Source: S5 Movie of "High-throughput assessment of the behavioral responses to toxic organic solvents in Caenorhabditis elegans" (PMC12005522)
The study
The author soaks synchronized young adult C. elegans in buffer containing one of 30 organic solvents (alcohols, cellosolves, ethers, ketones, acetate esters), moves them to an agar plate without solvent, films them and measures their locomotion (speed, immobility, body length, body bending) with tracking software.

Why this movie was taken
It is the example for the ether tetrahydrofuran in the part on posture during crawling. Worms (apparently wild type; the caption does not give the strain) were soaked in 2% tetrahydrofuran for 15 min, then about 50 were placed on the plate in a droplet and excess liquid was removed. Single panel, stereomicroscope with a colour camera, no fluorescent marker; worms appear dark on a grey background, with black side bars. Untreated worms are not shown alongside. Recording was at 30 frames per second for about 1 min; the file holds many repeated frames, so its real timing is unsure. No clock or scale bar; adults are about 1 mm long.

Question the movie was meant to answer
How do worms move, and what is their body posture while crawling, after this solvent exposure?

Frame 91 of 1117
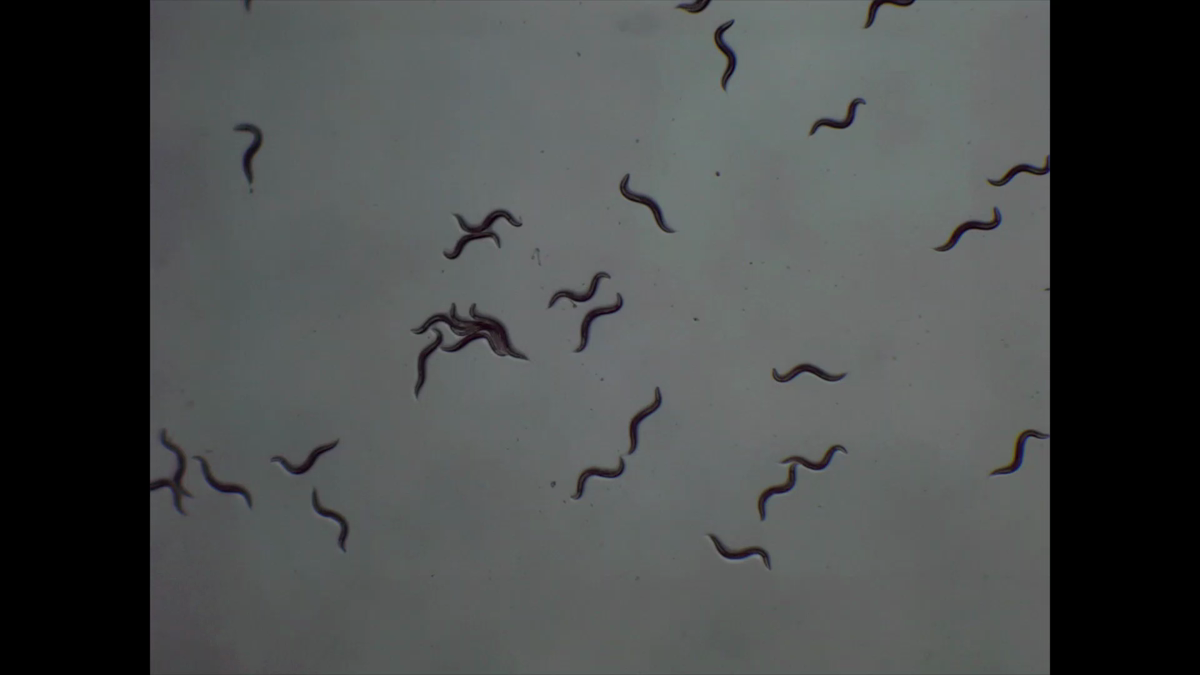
These adult nematodes are the control group, as the title "Control" just before them states, so they show how the motor system works without tetrahydrofuran. From other work, crawling depends on bending waves passed along the body: cholinergic motor neurons excite muscle on one side while GABAergic neurons relax the other, and stretch feedback carries each bend to the next segment. The pressurized body and elastic cuticle resist the muscles, and the agar's grip turns the wave into thrust. Tetrahydrofuran is small and amphiphilic, so it can probably enter tissues and disturb membranes or ion channels in nerve and muscle; any such effect has to be judged against these animals.

The worms hold organized, alternating bends: most carry a shallow S with two changes of curve along the body, several have one end hooked more sharply, and none is rod-straight or tightly coiled. End to end, a lone worm typically spans about 0.87 of its body length. Dorsal and ventral muscle are therefore active in turn along each animal. Several worms lie bundled side by side, probably held by residual liquid from the droplet. One frame cannot separate active crawling from a frozen posture.

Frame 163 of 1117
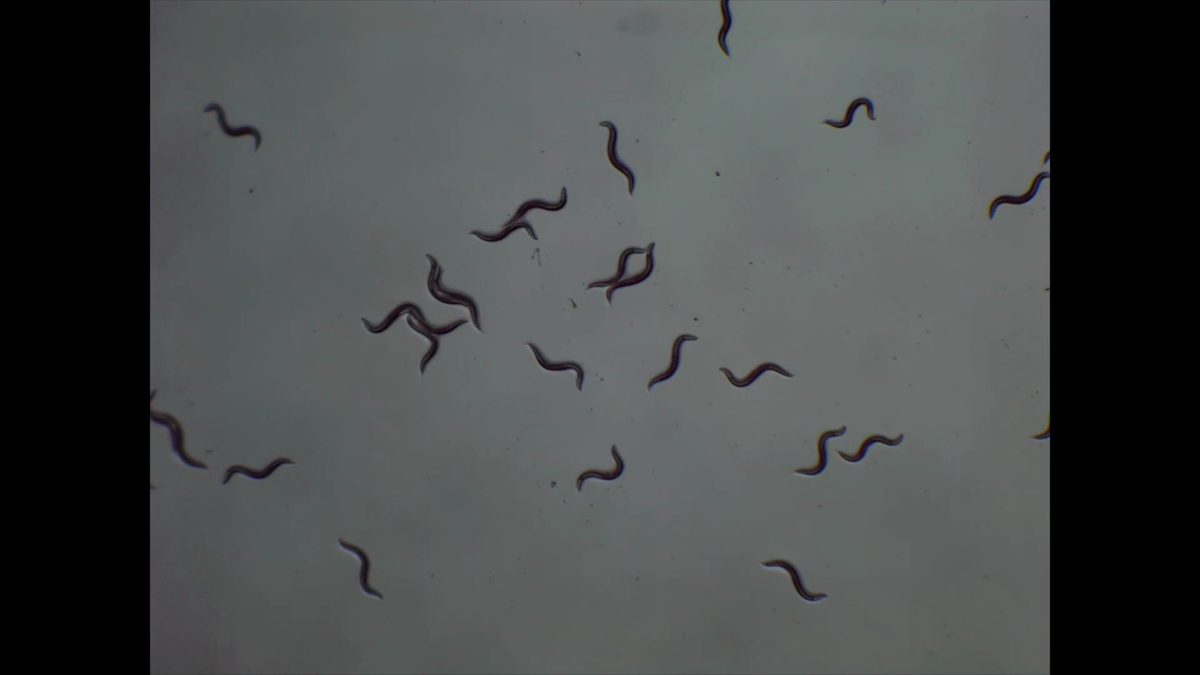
The motor circuit and body-wall muscle drive steady crawling in most of these control worms: bends change phase along the body and carry the animals forward. One worm right of centre replaces its central arch with the opposite curve while advancing most of a body length, as expected when dorsal and ventral muscles swap contraction along its length. The strongly hooked worm unfolds into an S as it moves away, so that hook was a passing phase or turn rather than fixed contracture.

One worm below the centre shows that the circuit can also run the wave the other way. It creeps forward with its blunt head leading, then backs up with its tapered tail leading, so its small net travel reflects a reversal rather than weak propulsion.

In the bundle, one worm slides out lengthwise and crawls free while the others fan apart; any liquid adhesion is therefore weak enough for muscle to overcome. Two that stay side by side hold nearly matching bends, probably through contact.

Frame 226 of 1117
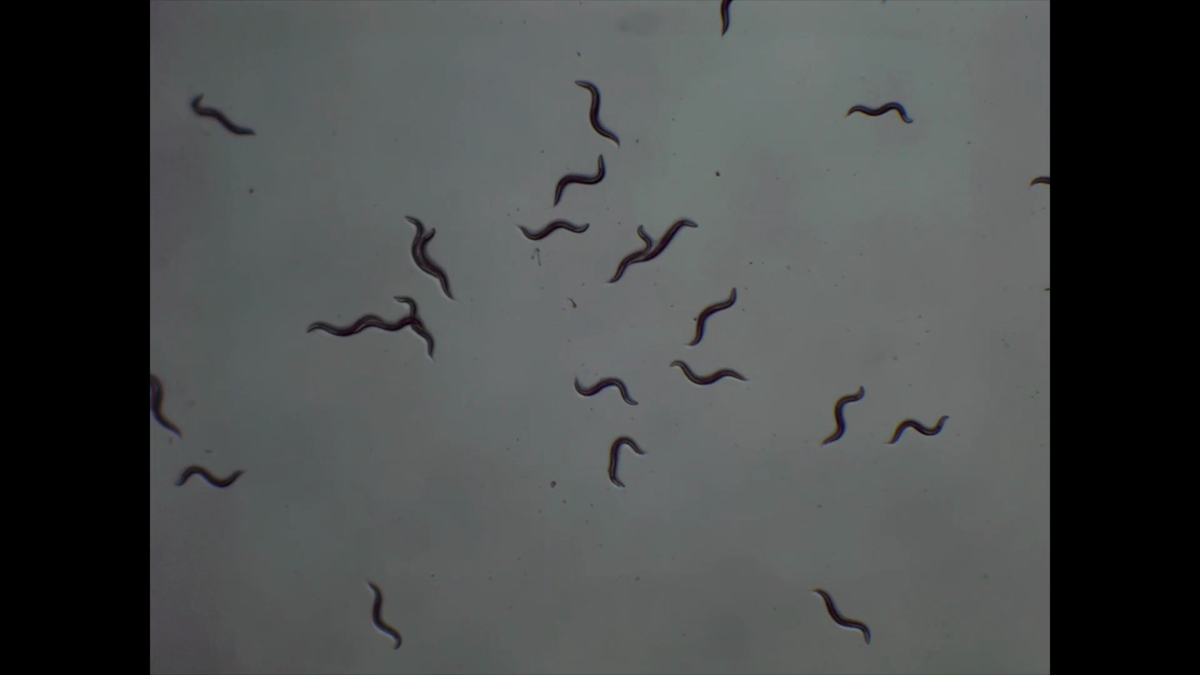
The motor circuit is still producing travelling bends, and most control worms turn them into net progress. One right of centre passes through roughly one full bend cycle, reversing and then regaining its curve, while advancing about two-thirds of a body length. Dorsal and ventral muscle must therefore contract and relax in turn, with enough grip on the agar for useful thrust.

The central pair slides past one another: one worm draws ahead along its neighbour, which stays nearly in place with one end hooked. The upper pair separates, and another worm stretches outward from the bundle. The left side-by-side pair moves together, then forks at its leading end, so contact appears to couple their bends only loosely.

The worm below the centre ends its reversal. It backs a little farther, tail leading, then stops with its body in a deep hook while the head begins to bend toward a new course, probably the start of the sharp turn that often follows a reversal. An upper-left worm curls one tip with its body flatter, which also looks like steering. Deep local bends therefore belong to normal reorientation in these unexposed animals.

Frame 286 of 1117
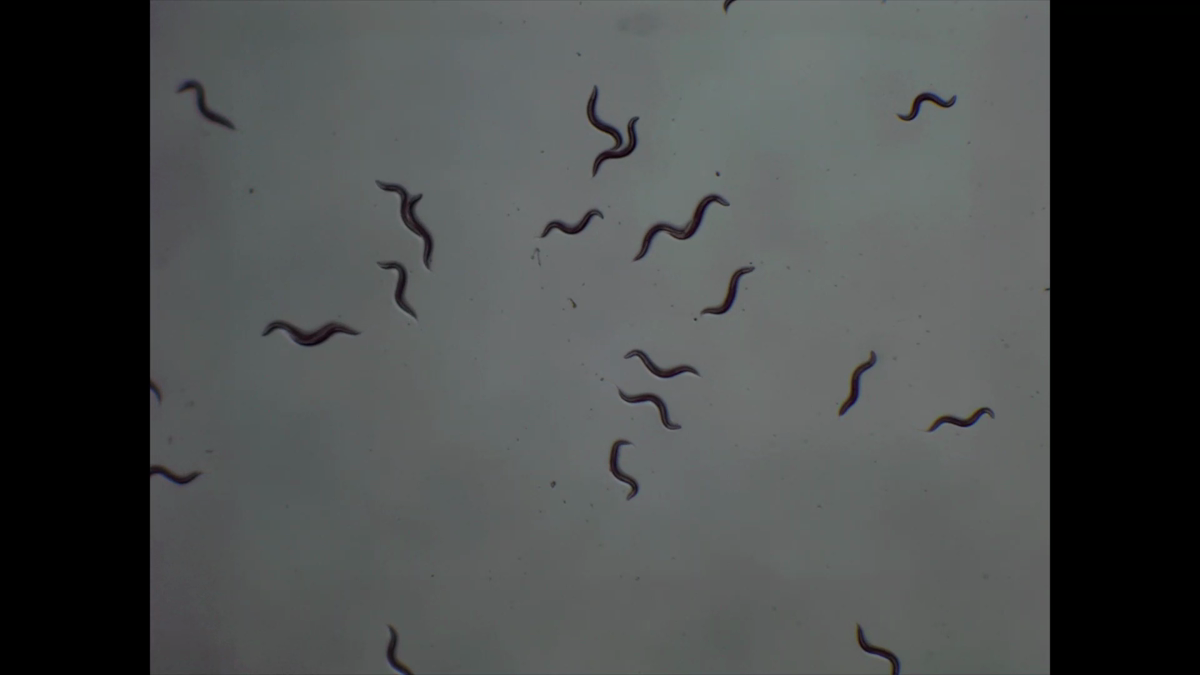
Control worms switch the direction of crawling as well as sustain it. The uppermost central worm advances away from its neighbour, then backs toward it until the two touch. The switch starts before contact, so touching that neighbour did not trigger it. In other work, command interneurons switch motor drive between forward and backward; that circuit is probably what we see acting here.

The upper-left worm's curled tip opens into a broad arch as it advances, so the curl was a passing bend. The worm below the centre comes out of its reversal: its blunt head swings round, the body passes from a C toward an S, and the animal sets off slowly on a new heading, roughly at a right angle or more to the old one. Its low travel is therefore the cost of reorienting.

One worm leaves the left-hand bundle. The remaining pair travels with matching bends, and the right-hand pair's fork closes as their curves align, probably through contact or a liquid film. Two central worms pass in opposite directions, confirming self-propulsion rather than drift, and several others leave the field outward.

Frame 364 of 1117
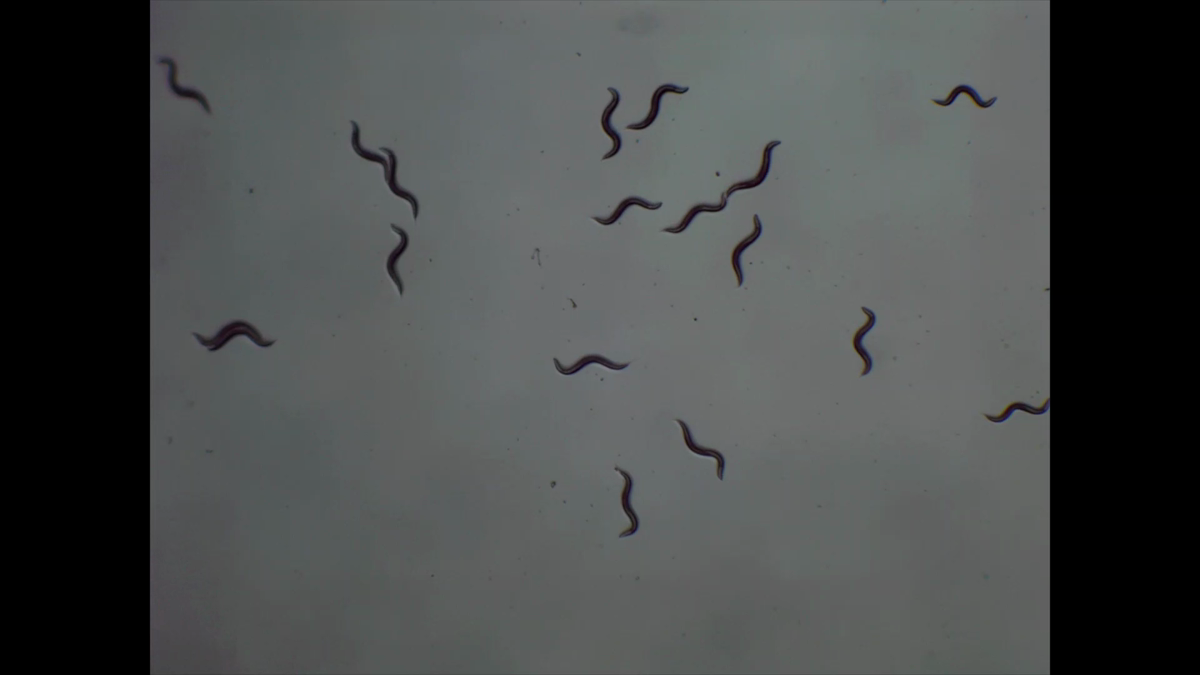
The motor circuit keeps generating travelling waves, and in the control worms it can also end a reversal. The upper central worm backs farther down alongside its neighbour, then crawls forward again while the neighbour pulls away, although contact may have prompted the return.

Matching bends do not bind the worms together. The right-hand pair draws out into single file, with the leader advancing farther, and another pair to the left also slides nearly end to end. The far-left pair stays aligned, replacing its central trough with an arch as it travels.

The worm below the centre, its turn complete, straightens into an S and advances about half a body length along its new course; a central neighbour covers about a full length over the same interval. Several worms have crawled out of view, so those remaining may underrepresent the fastest or most outward-directed animals. None shows lasting coiling or rigidity.

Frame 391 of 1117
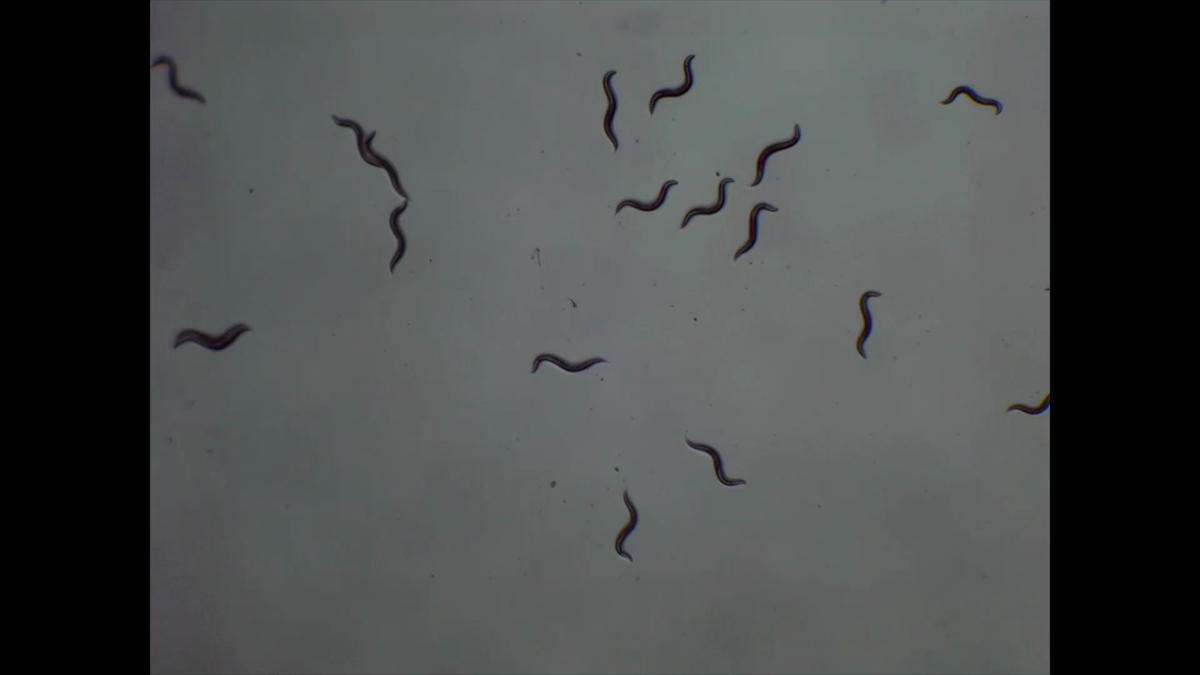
The control worms crawl with little slip. In the central worm and in the far-left pair, each bend stays almost fixed on the agar while the body threads through it, so the arch at mid-body is replaced by a trough as they advance roughly a third of a body length. This is what is expected when each segment repeats the bend of the one ahead, probably through stretch feedback between motor neurons, and the agar resists sideways sliding. Across the control recording, steadily crawling worms take about 52 frames per bend cycle and advance about half a body length with it, which sets the standard for efficient thrust.

The worm below the centre keeps to its new heading at a similar pace, so its turn cost it only time. In the right-hand file, the leader pulls clear while the follower bends its leading tip sharply aside; two neighbours also angle their leading tips, probably steering.

On the left, three worms form a chain: a follower overlaps the worm ahead, and a third reaches its trailing tip. Shared direction or liquid could explain this.

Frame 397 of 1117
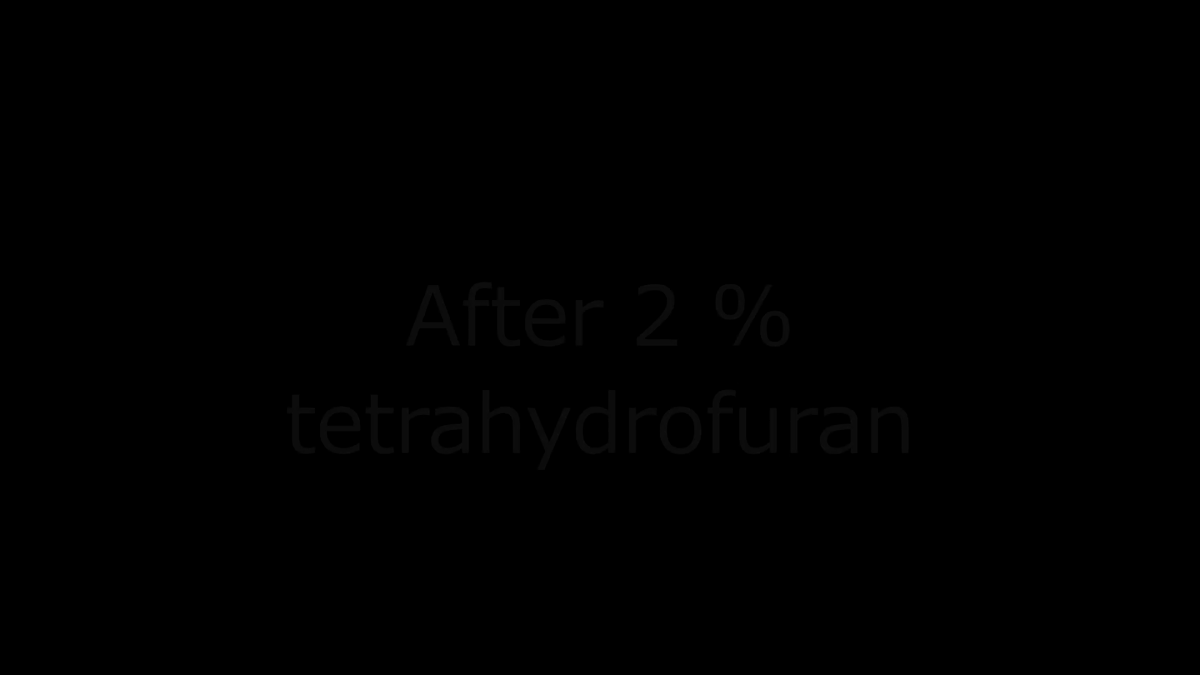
No worm is visible now, so this moment shows no new behaviour. The title "After 2 % tetrahydrofuran" is fading in, which ends the control part and announces the solvent-treated group.

The control worms provide the baseline: an intact motor circuit sends shallow, alternating bends along the body with little slip, switches between forward and backward drive, and uses brief deep hooks to reorient. If tetrahydrofuran disturbs nerve or muscle excitability, treated worms could depart from this in bend depth, wave regularity, travel or body length.

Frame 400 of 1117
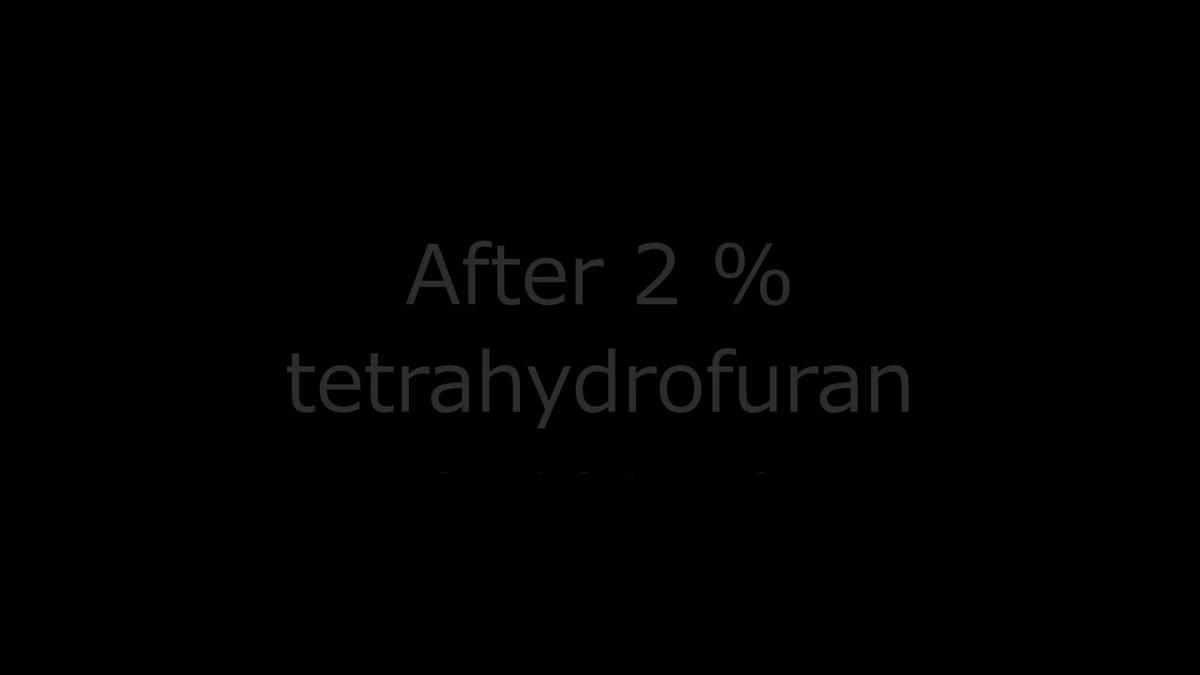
No worms are in view, so this interval adds nothing about their motor circuit, muscles or recovery. Only the title "After 2 % tetrahydrofuran" changes, growing clearer as a further line, still unreadable, begins to enter beneath it.

The title marks the boundary between the control worms and the treated ones. The useful comparison is whether dorsal and ventral muscle still alternate and pass each bend along the body, and whether that wave still produces travel. A weaker motor drive would probably give flatter or slower bends, while excess contraction on one side, or poor relaxation of the other, could leave the bends deep and the body short.

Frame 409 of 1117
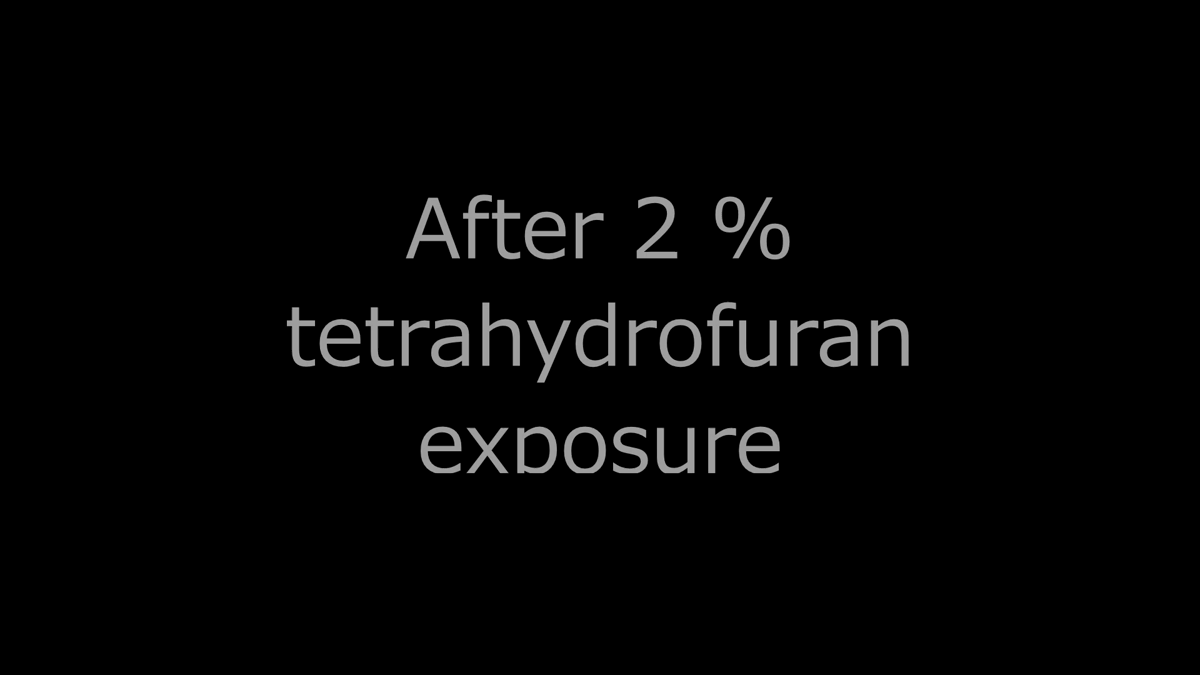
No worms are in view, so the motor circuit and muscles show nothing new. The title now reads "After 2 % tetrahydrofuran exposure", so the next worms are the soaked ones, to be compared with the control group already seen.

"After" also fits the protocol: the soak is over and the plate holds no solvent. Any change in posture would then reflect tetrahydrofuran still in the tissues or an effect that outlasts it, not continuing exposure. Because the molecule is small and volatile, it probably leaves the body fairly readily, so a reversible effect on membranes or channels could fade during filming, whereas damage to nerve or muscle should persist.

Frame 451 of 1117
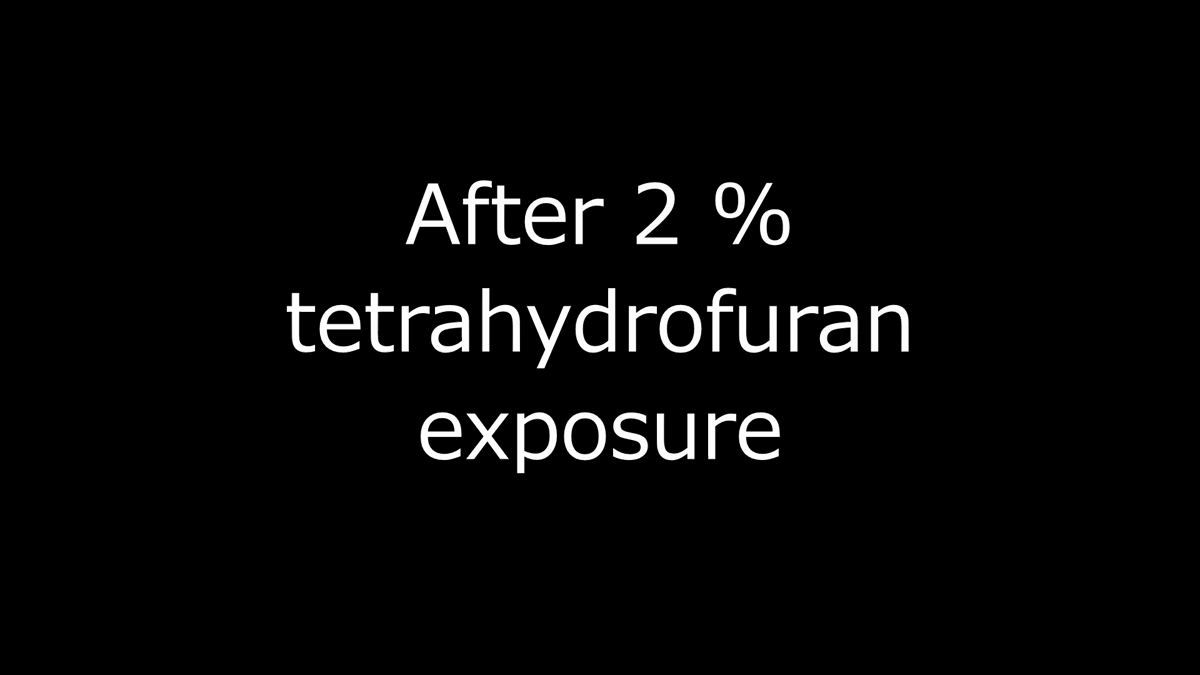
No worms are in view, so nothing new is learned about their motor circuit or muscles; the title is simply complete and holds at "After 2 % tetrahydrofuran exposure", with no further detail such as the time since the soak.

That missing time limits what the next worms can tell us. If tetrahydrofuran acts reversibly on nerve or muscle membranes, posture would depend on how long the animals have been off the solvent, so near-normal crawling could mean either resistance or recovery. The title also breaks the recording, so individual worms can't be followed across it; any comparison will be between the control group and the treated group, not before and after in the same animal.

